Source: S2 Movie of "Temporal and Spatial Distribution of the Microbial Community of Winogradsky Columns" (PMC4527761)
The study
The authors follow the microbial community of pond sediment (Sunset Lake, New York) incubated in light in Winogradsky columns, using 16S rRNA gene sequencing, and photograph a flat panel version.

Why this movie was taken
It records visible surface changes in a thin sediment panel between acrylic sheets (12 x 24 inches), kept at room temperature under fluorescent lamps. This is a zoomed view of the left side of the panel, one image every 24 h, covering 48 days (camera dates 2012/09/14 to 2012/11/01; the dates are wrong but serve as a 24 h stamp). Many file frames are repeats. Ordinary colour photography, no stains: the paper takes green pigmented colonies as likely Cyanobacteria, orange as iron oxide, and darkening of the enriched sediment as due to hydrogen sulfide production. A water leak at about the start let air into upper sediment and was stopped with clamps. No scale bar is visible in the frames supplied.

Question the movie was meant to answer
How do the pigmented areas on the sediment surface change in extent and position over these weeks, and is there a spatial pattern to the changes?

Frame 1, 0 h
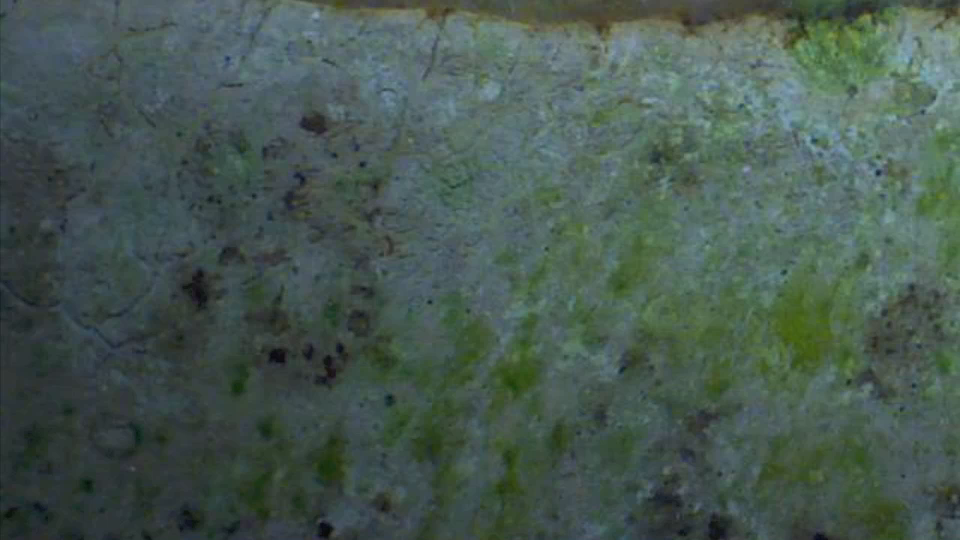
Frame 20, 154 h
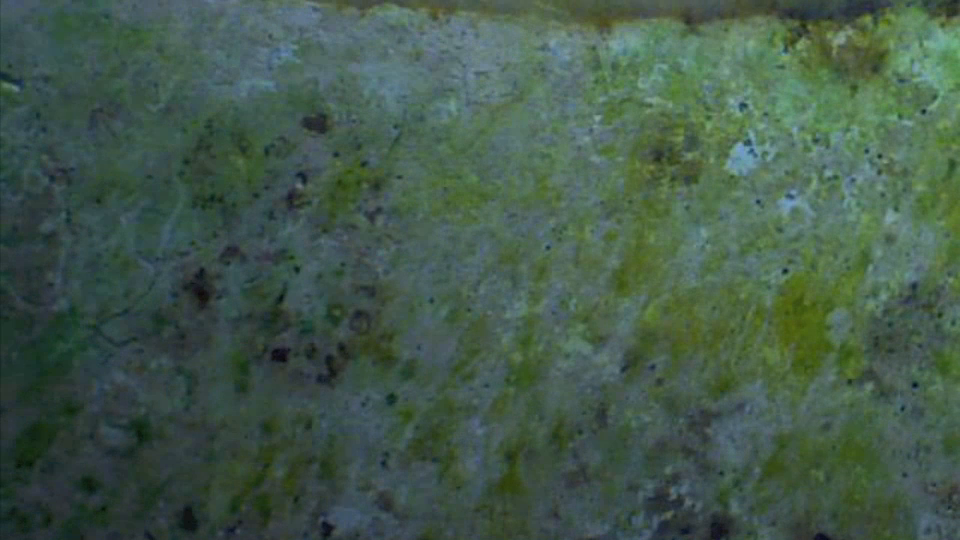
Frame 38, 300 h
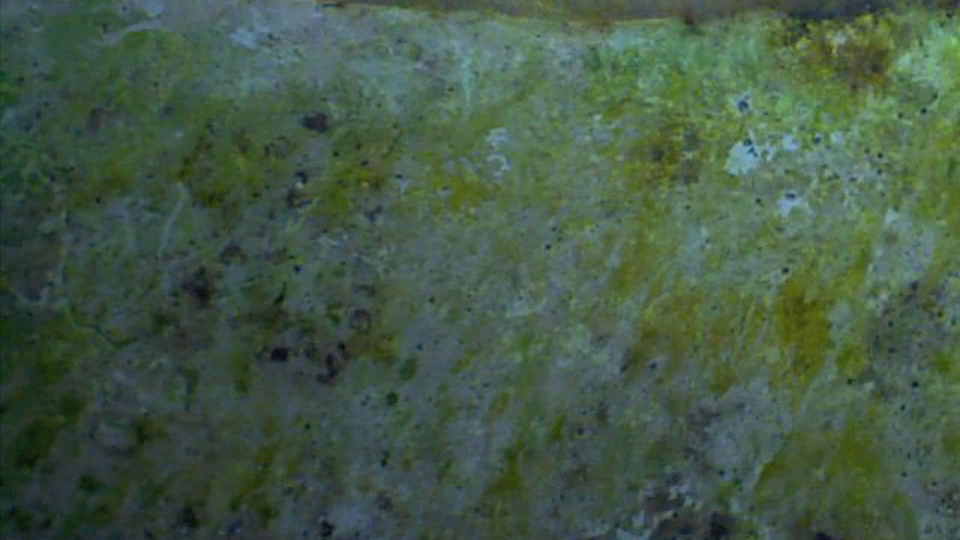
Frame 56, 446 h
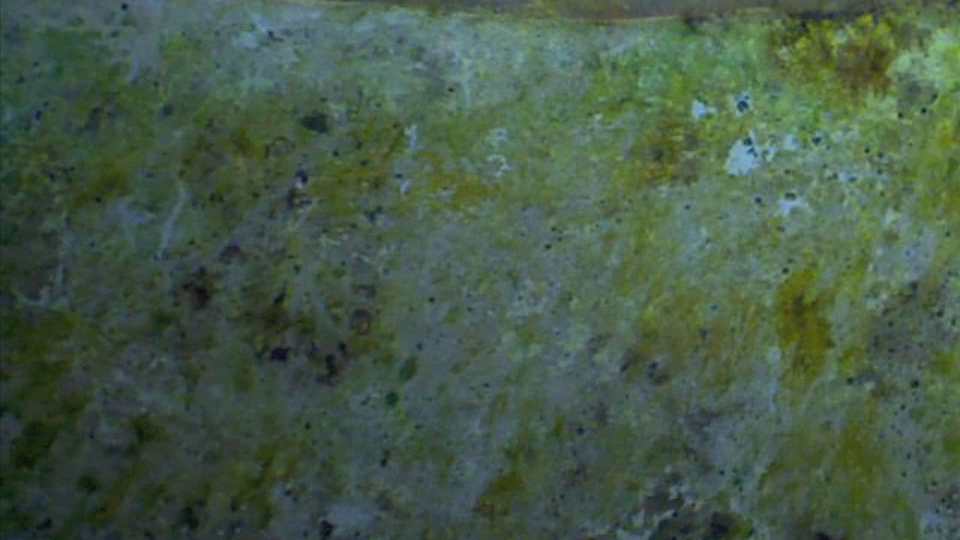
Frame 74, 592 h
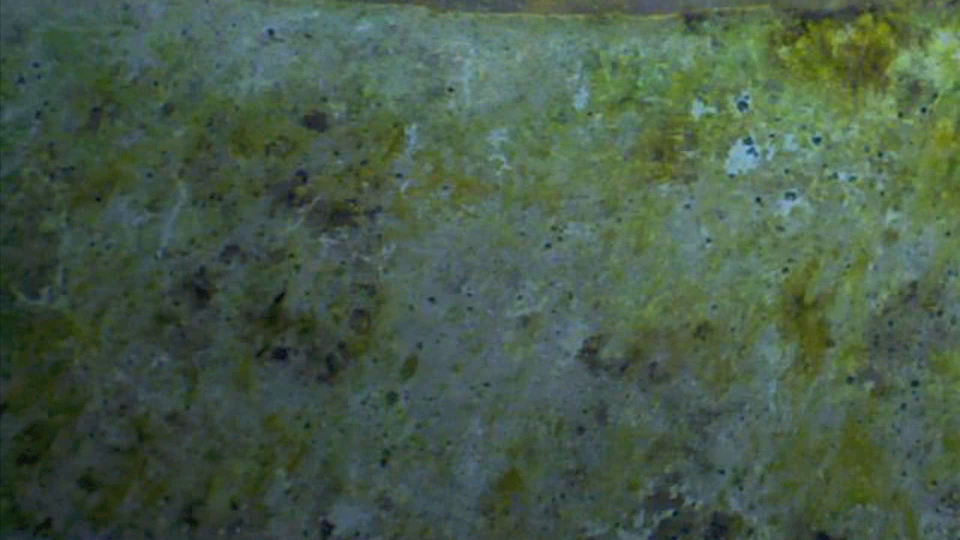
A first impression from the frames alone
Thin dark tracks seem to change between days, then vanish by about the first week. At 0, 32 and 65 h, fine dark, curved or branched lines cross the upper sediment, and several are not in the same place from one sampled time to the next. Few remain by 130-162 h. Inference: these may be burrows of small worms or insect larvae that stop working as oxygen falls or the panel seals. Shrinkage cracks or air channels from the leak could also open and close. Their loss roughly coincides with the first bare patches, so less burrowing might let gas collect, but this is only a coincidence in time.

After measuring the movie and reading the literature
Two weeks of shifting tracks in pond mud
Fine dark winding lines, which may be tunnels of small worms or insect larvae, kept forming and being erased in the upper mud of one panel for about two weeks and became rare at about the time a leak was clamped, but no animal was seen.

What would settle the matter is missing: no animal is resolved in any of 49 daily images, oxygen was not measured, and there is one panel and no animal-free control. The observation stands; its cause does not.

Pond mud behind acrylic can show the tunnels of animals living in it. The first reader saw fine dark lines that seemed to shift and then vanish. Tracing agrees in part: of 14 measurable lines, 4 were absent on the first day and came later, 8 had faded to background by day 5, 4 were still above it on day 7 and none on day 20. Some only faded in place. Lines were chosen by eye, a fixed speck also lost contrast at day 7, and automatic counts in this movie found no excess over texture. Drift and keyframes do not explain the early changes.

The full-length movie of the same panel shows that this is the end of a longer episode. New dark objects in the upper mud were 0-5 a day until day 13 and 6-15 a day on days 14-26, in total 131 against 55 in an equal lower band, then 1-4 a day on days 30-35. Fine winding networks are visible through that window, starting near the rim. A staggered rise of line strength suggests downward spread, but two steps follow keyframes and deeper bands rise without visible tracks.

Small burrowers are the best single explanation of the early networks, about 60%. The only stated mesh is a 1/8 inch sifter. Cracks are a serious rival. The networks precede the leak by two weeks and differ from the broad jagged cracks of day 5, yet the lines that are new in this movie all appear on or after the clamp day, and day 29 shows a burst in upper and lower mud alike. Leak or clamp cracks could account for them.

The ending also fits the clamps, first seen on day 29, although counts were already lower on days 27-28 and two lines strengthened afterwards. Clamping, oxygen loss, departure of animals and covering by green film are not separated.

Green growth rose in the track zone afterwards, but on the left it rose in deeper mud too, so a grazing or disturbance effect is not supported.

The paper does not mention tracks or animals in the passages searched and read, nor in Figs 1 and 7 and S1 Fig. Wormcam already shows burrow turnover through a window, with the animals in view. What remains is a possible case in one Winogradsky panel, of modest interest.

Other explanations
1. Gas, shrinkage or leak cracks (about 30%; about 40% for the lines new in this movie). FOR: J1, P2, N2 and T4 appear on or after the leak/clamp day; S1 day 29 has a burst of 15 new objects in upper and lower bands alike; T4 lies along older line D0; jagged cracks occur on S1 day 5 and a dark slot at 3 d in a sister column. AGAINST: day-5 cracks are broad and jagged, unlike the fine winding networks; those networks precede the leak by two weeks, so leak air did not start them (gas could have).
2. Clamping ended the activity (cause or contributor, about 50%; compatible with either origin). FOR: clamps first seen on day 29, counts fall from day 30. AGAINST: counts already 7 and 6 on days 27-28; R3 and T4 strengthen 2-3 days after clamps.
3. Green film covers the lines (contributor, about 25%). FOR: greenness rises as they fade. AGAINST: I0 and most of B0 go within 1-3 days. The loss of a fixed speck on day 7 fits covering or local change and warns against reading every loss as erasing.
4. Compression (under 5% as the whole cause). FOR: keyframes every 8 days change texture. AGAINST: traced changes on days 1-5 are between keyframes.
5. Filamentous microbes (about 5%). FOR: they can form strands. AGAINST: dark lines without visible pigment.

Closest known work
PMC3321014 (opened, passages only), Wormcam, is the nearest. Same: time-lapse through a window in sediment, thin burrows made over time, fewer and shallower with low oxygen. Differs: animals seen and oxygen measured there, in an estuary; neither here. Left as new: only a possible case of the same kind in one lit Winogradsky panel.
PMC4125166 (opened by word search): Winogradsky 16S survey; no match for worm, nematode, burrow, invertebrate, animal, crack, eukaryot.
Abstracts only: PMC12441751 (worms burrow by crack propagation, so burrow and crack are not exclusive), PMC4070664 (oxygen in burrows; both), PMC13768370 and PMC11125464 (Tubifex or midge larvae and gas emission).
Searches on Winogradsky with invertebrates or bioturbation gave no report of burrows in a column or panel; this covers open papers' titles and abstracts only.

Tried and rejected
Ridge and oriented-line counts on single days: marked texture everywhere. New-line count in the main movie: upper zone dark no higher than bright, and the lower zone higher. Day-to-day texture correlation: upper below lower on days 1-7 (0.84-0.88 against 0.92-0.94), suggestive only; S1 correlations dip at keyframes. Sign-flipped count in S1: equal to the dark count, so not a working null. Control marks in a check: not clean. Zoom registration returned no output, so no scale or speed is claimed. My first draft placed the start of the S1 rise at days 12-14 and treated day 29 as track activity; the counts put the rise at day 14 and show day 29 as panel-wide.

